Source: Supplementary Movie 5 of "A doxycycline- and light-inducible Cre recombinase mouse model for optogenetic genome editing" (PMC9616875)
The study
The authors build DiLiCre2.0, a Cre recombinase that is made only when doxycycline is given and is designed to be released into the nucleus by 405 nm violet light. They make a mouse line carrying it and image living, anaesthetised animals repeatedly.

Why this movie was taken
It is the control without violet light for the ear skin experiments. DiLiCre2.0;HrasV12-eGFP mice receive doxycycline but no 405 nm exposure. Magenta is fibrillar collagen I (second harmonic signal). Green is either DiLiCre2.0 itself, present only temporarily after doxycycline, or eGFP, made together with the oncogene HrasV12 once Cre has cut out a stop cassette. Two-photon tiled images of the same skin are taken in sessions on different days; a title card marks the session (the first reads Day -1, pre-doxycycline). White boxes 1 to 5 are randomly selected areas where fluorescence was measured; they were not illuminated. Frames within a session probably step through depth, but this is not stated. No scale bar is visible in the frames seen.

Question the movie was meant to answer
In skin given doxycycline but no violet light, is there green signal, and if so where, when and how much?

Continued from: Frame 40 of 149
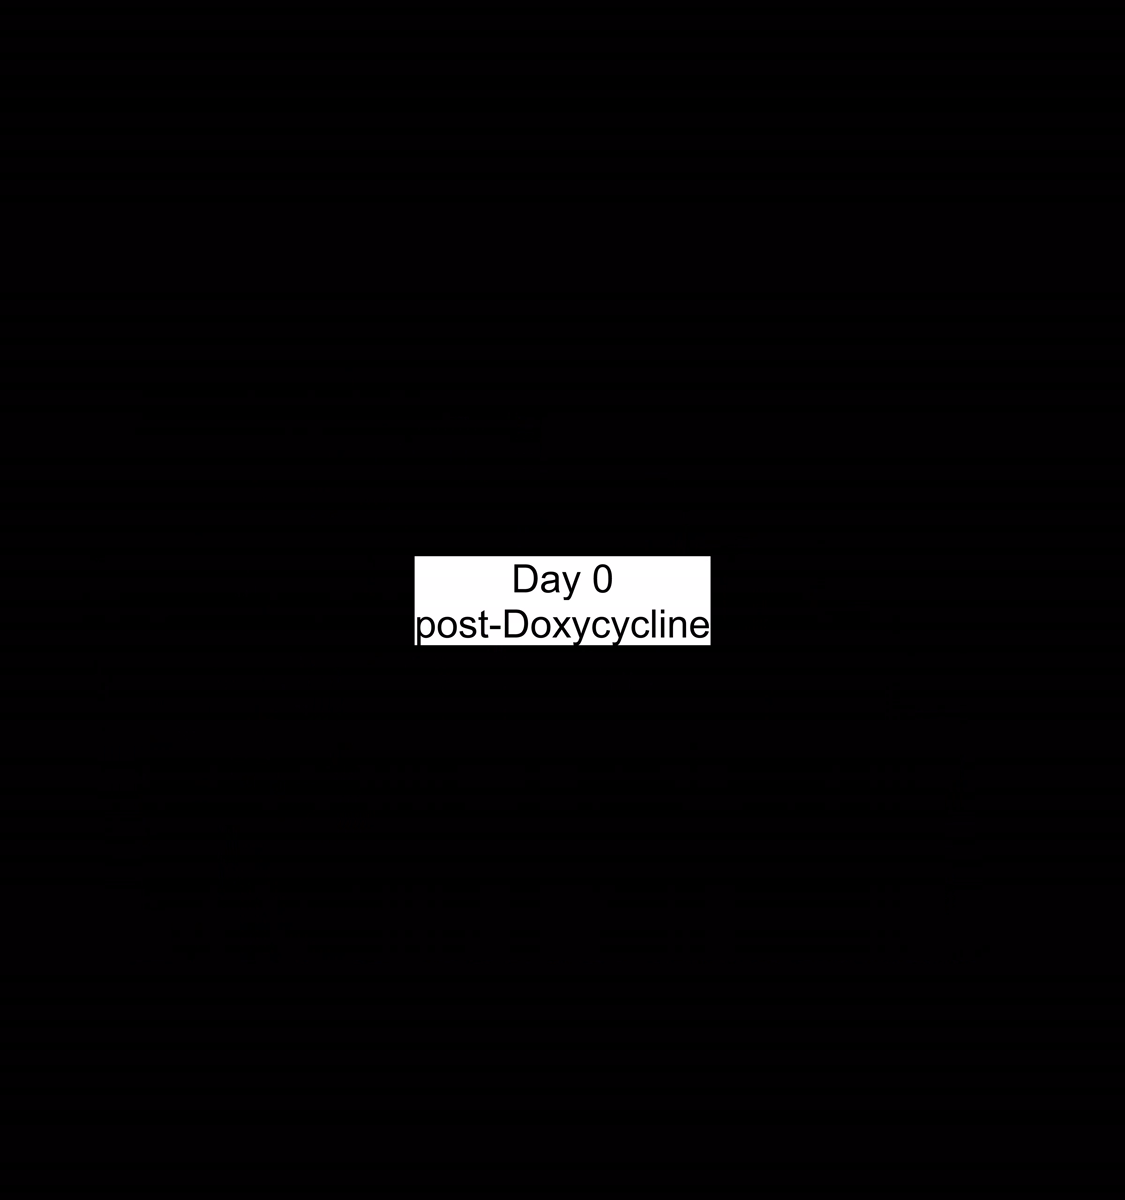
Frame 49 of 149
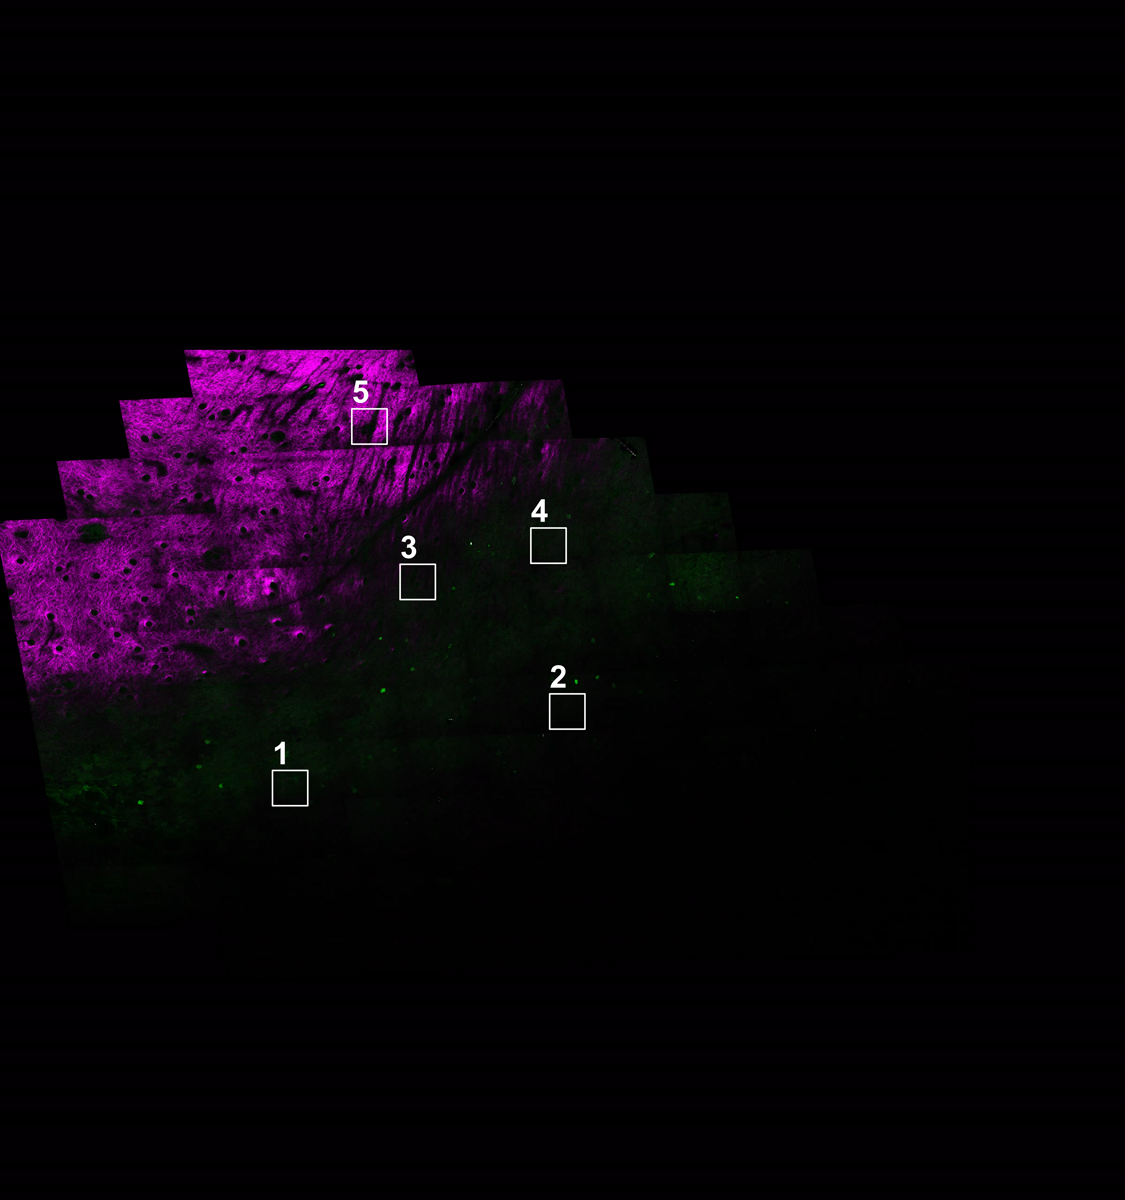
After doxycycline, the epidermis probably begins to show DiLiCre2.0: a patchy haze and scattered bright, cell-sized spots appear just above the dermis, more numerous than at Day -1. The signal precedes collagen as the plane descends and largely gives way to it, placing it mostly in epidermis or follicle openings rather than dermal fibroblasts. Its unevenness could reflect variable doxycycline delivery, transgene activity or the angle at which the plane cuts the skin; some of it steps at straight tile borders, which tissue would not do.

The haze alone is not proof, since keratin, sebum and doxycycline itself can fluoresce here. Isolated bright spots might be high-expressing keratinocytes or debris; later fading or persistence must separate transient Cre from eGFP. Areas 1 to 4 contain at most haze, with a few spots beside area 2, and area 5 is already mainly collagen, with faint signal left only in its furrow and follicle holes.

A thin surface filament precedes the long dark band between areas 5 and 4 along the same course, so this one may be a hair shadow.

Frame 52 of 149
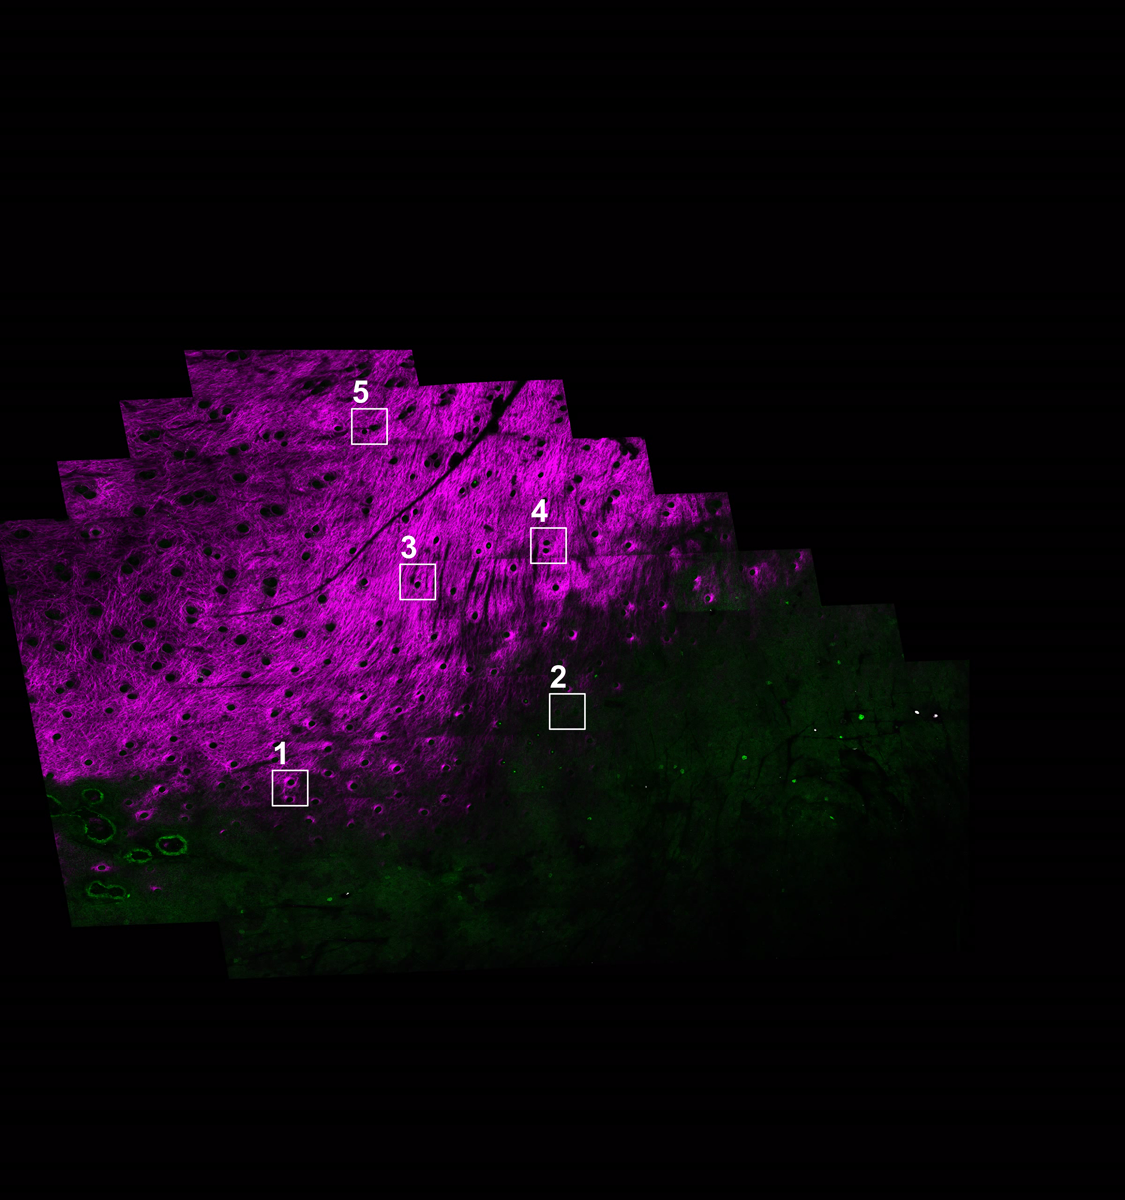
After doxycycline, the thin epidermal layer keeps producing diffuse reporter-channel signal as new skin comes into focus, consistent with widespread, weak DiLiCre2.0, though autofluorescence remains possible. The haze now reaches past area 2 to the far margin, again ahead of collagen. Where dermis has been reached, the signal does not end: hair follicles carry it downward, each hole in the collagen glowing about twice as brightly as the matrix around it. Before doxycycline the same holes barely exceeded the matrix. Follicle epithelium is continuous with epidermis, so this fits the same product being made in both.

The spots beside area 2 largely disappear within a few planes, as cell-sized, shallow objects would. Some distant spots are bright in both channels, so those are more likely debris than expressing cells. At the margin beyond area 1, irregular, hollow rings sharpen out of the patchy haze. They are larger than most collagen-rimmed follicles and could be follicle openings or epidermal folds expressing DiLiCre2.0, autofluorescent keratin, or trapped bubbles.

Areas 1, 3 and 4 now contain collagen and weakly glowing follicles but no distinct bright cell; area 2 remains haze.

The long band beside area 5 narrows and sharpens with depth, unlike a simple shadow, so my earlier reading weakens: a furrow, or a hair pressing into the skin, fits better.

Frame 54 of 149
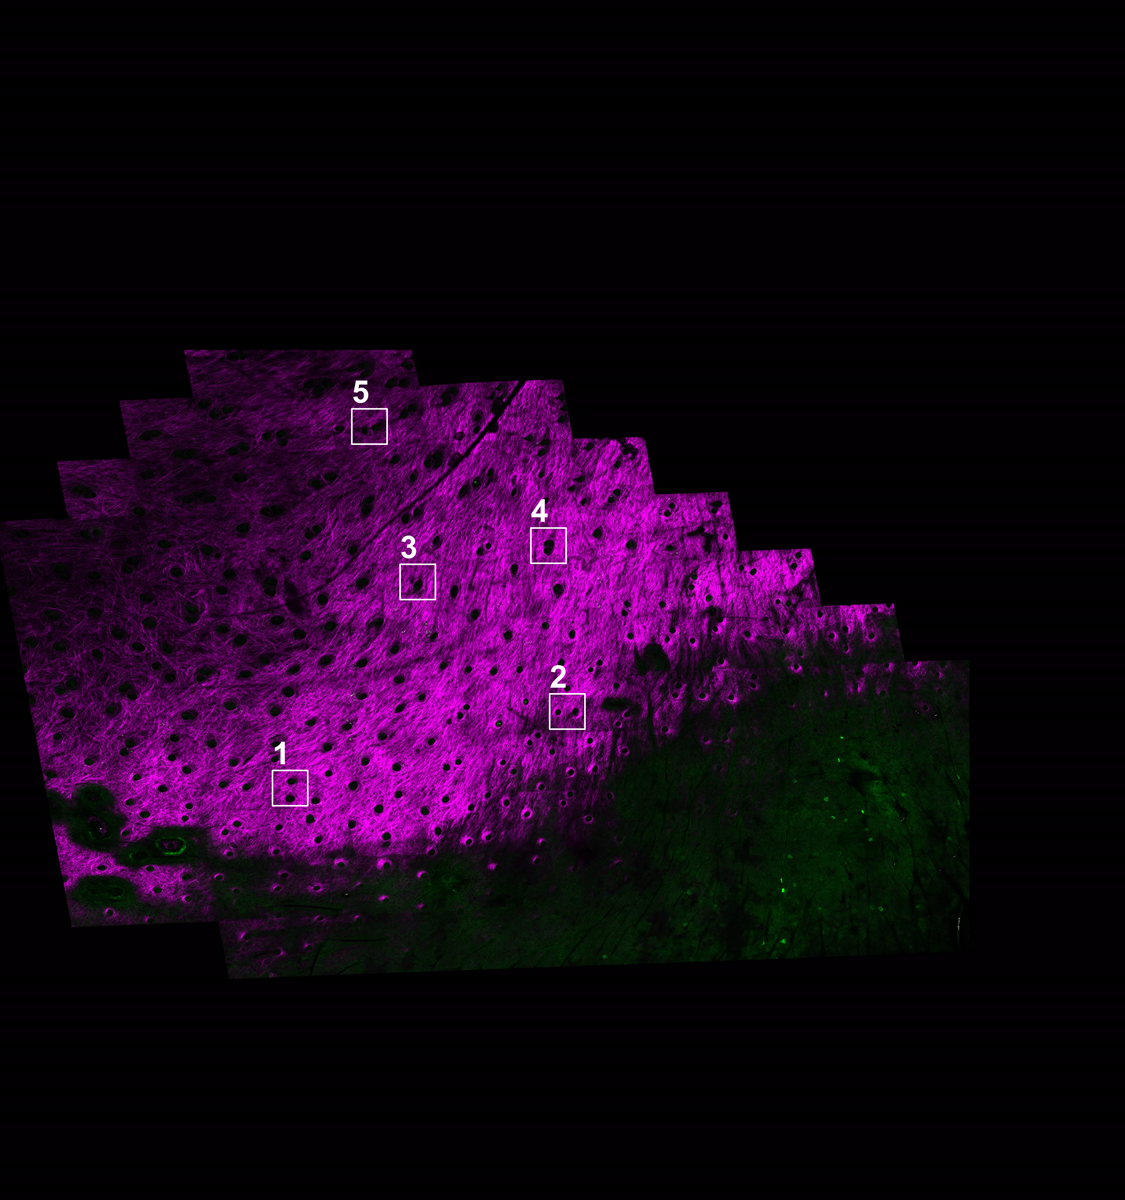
The doxycycline-treated skin holds its diffuse reporter signal in epithelium, both the layer above the dermis and the follicles that run down through it. Where collagen replaces the haze, the matrix is weak but the follicles stay lit, including the pairs in areas 2 and 4. That distribution favours DiLiCre2.0 in keratinocytes over a general tissue glow, though keratin and residual doxycycline remain possible. All five areas have now reached dermis; they contain these faint follicles and, around area 3, fine granules like those seen before doxycycline, but no distinct bright cell. Toward the far margin the haze brightens and new spots appear while earlier ones, including the dual-channel debris, vanish, so shallow epidermis is probably being sampled in turn.

The hollow rings beyond area 1 mostly fade or shrink, leaving rounded, collagen-free pits in surrounding dermis. That favours the epidermal lining of depressions, perhaps dented by trapped bubbles, over ordinary follicles; the lining could carry keratin autofluorescence or DiLiCre2.0.

Area 4's two follicle holes merge into one wide gap, probably where paired follicles and their sebaceous glands meet; faint reporter-channel signal fills it, but gland and follicle cannot be told apart. Collagen fills the furrows between areas 3 and 4 and the lower end of the long band, supporting a furrow there.

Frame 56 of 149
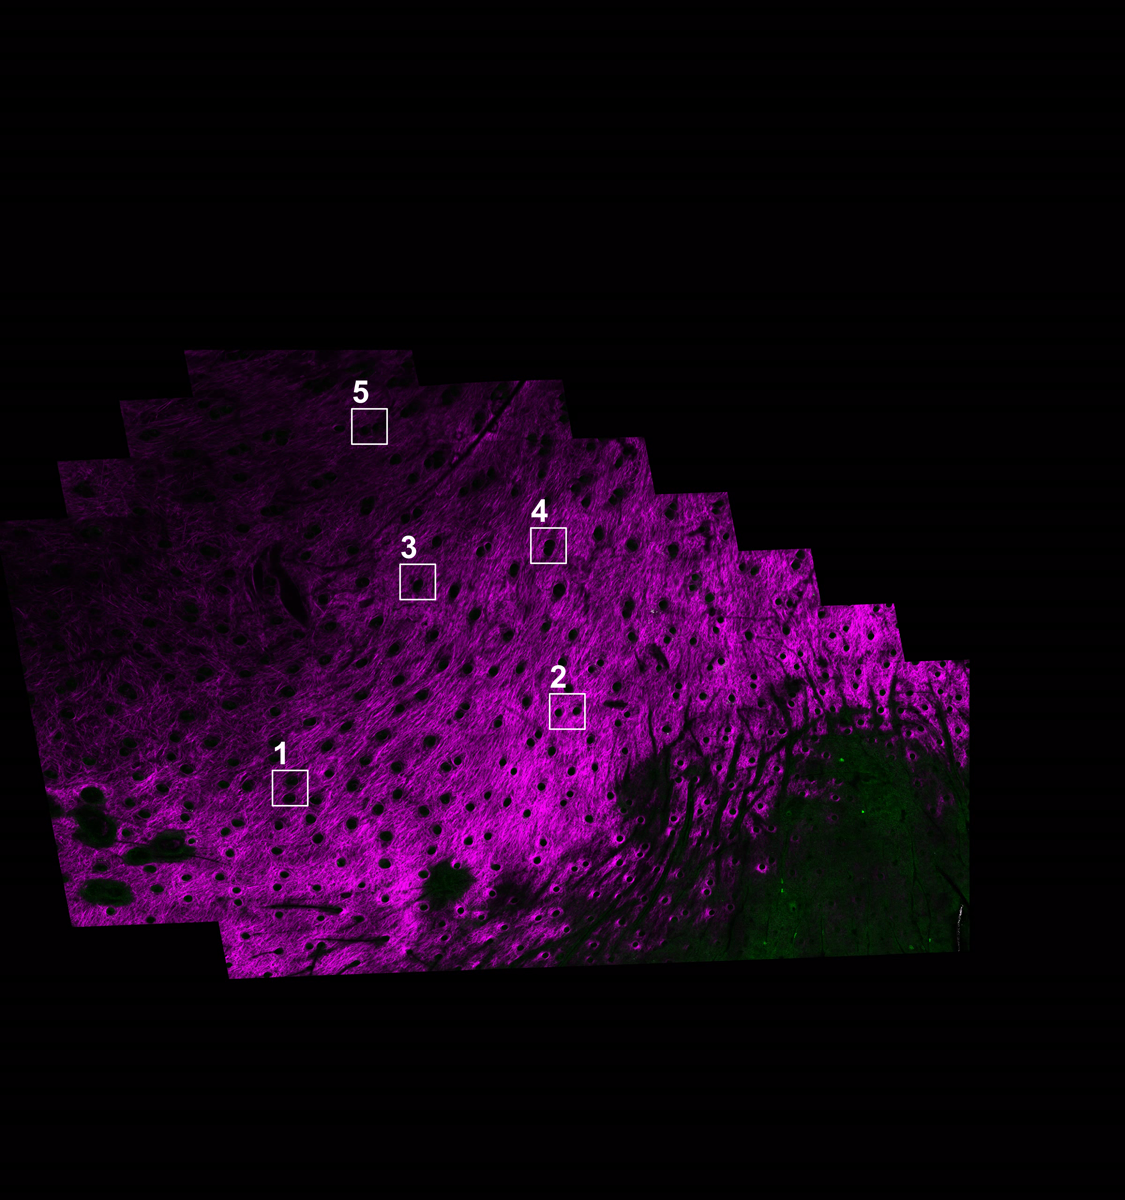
The doxycycline-treated epidermis loses its broad haze from view as dermis is reached, while the follicles uncovered there keep a faint reporter-channel signal along the part of their length now crossed. The haze shrinks to the lowest corner of the ear as collagen replaces it along the margin. Many of the bright spots vanish within two planes, fitting shallow cells or debris; a few remain in the haze. All of this is compatible with weak DiLiCre2.0 in epidermis and follicle epithelium, or with autofluorescence, and the five areas show weak follicle signal without a distinct bright cell.

The last bright ring beyond area 1 is gone, but its collagen-free pit keeps a faint haze. A similar rounded patch is now isolated by collagen nearer the margin. Both support epidermis dipping into local depressions, perhaps pressed in by bubbles. Curving furrows surround the remaining haze, probably epidermal folds.

Beside area 3, a spindle-shaped channel and a thinner curved companion sharpen as collagen dims, possibly vessels within deeper dermis. The paired holes in area 1 widen, consistent with follicles broadening toward their glands.

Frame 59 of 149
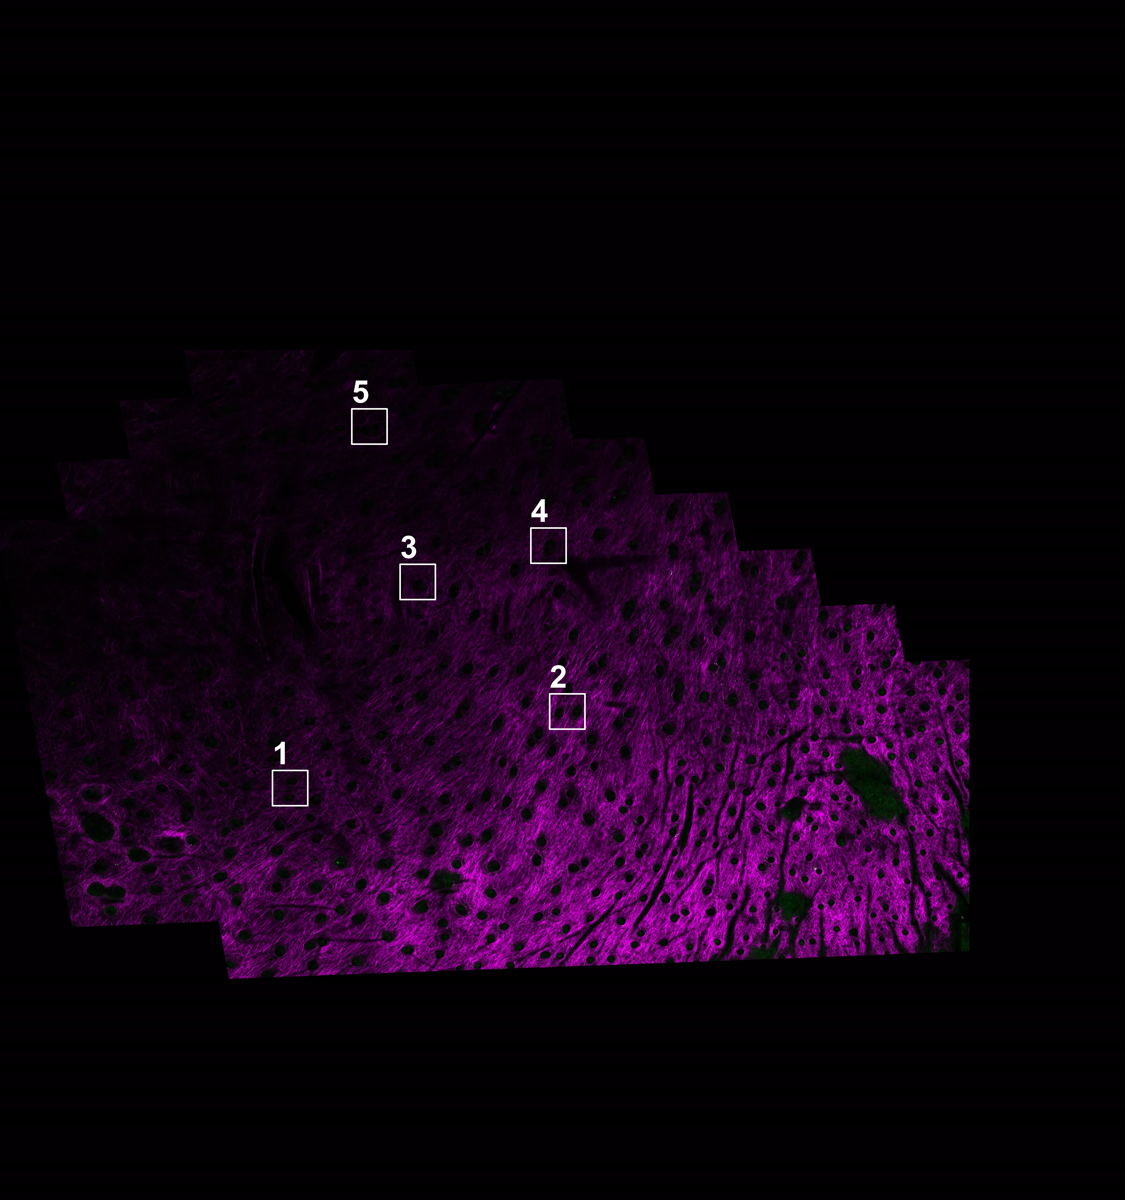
The doxycycline-treated skin now keeps its reporter-channel signal in two places: small, rounded pockets near the far margin, closed in by dermal collagen, and the follicles, which still glow about twice as brightly as the matrix. Above the collagen, the epidermal haze of this session reached about five times its level at the matching depth before doxycycline. Follicles gained more contrast over the matrix as well, from about 1.2-fold to 2-fold, which a brighter detector setting alone would not produce. This is the pattern expected of inducible DiLiCre2.0 across skin epithelium, although fluorescence of doxycycline itself could contribute. The bright spots within the earlier haze vanish by the next plane, so they were shallow; whether they were expressing keratinocytes or debris remains open. Areas 1 to 5 show no distinct bright cell beyond their follicle signal and a few granules, and dimming collagen in areas 3 to 5 shows that sensitivity is falling at depth.

Narrow, roughly parallel furrows are left as matrix fills between them, and most thin further, supporting folded skin that tapers with depth. Beyond area 1, the large pits shrink or split into smaller, collagen-rimmed hollows, again fitting depressions with uneven floors.

Beside area 4, a branching, collagen-poor channel emerges and extends within deep dermis. Similar channels appeared there before doxycycline, which favours stable anatomy, probably a branching vessel, over a surface shadow.

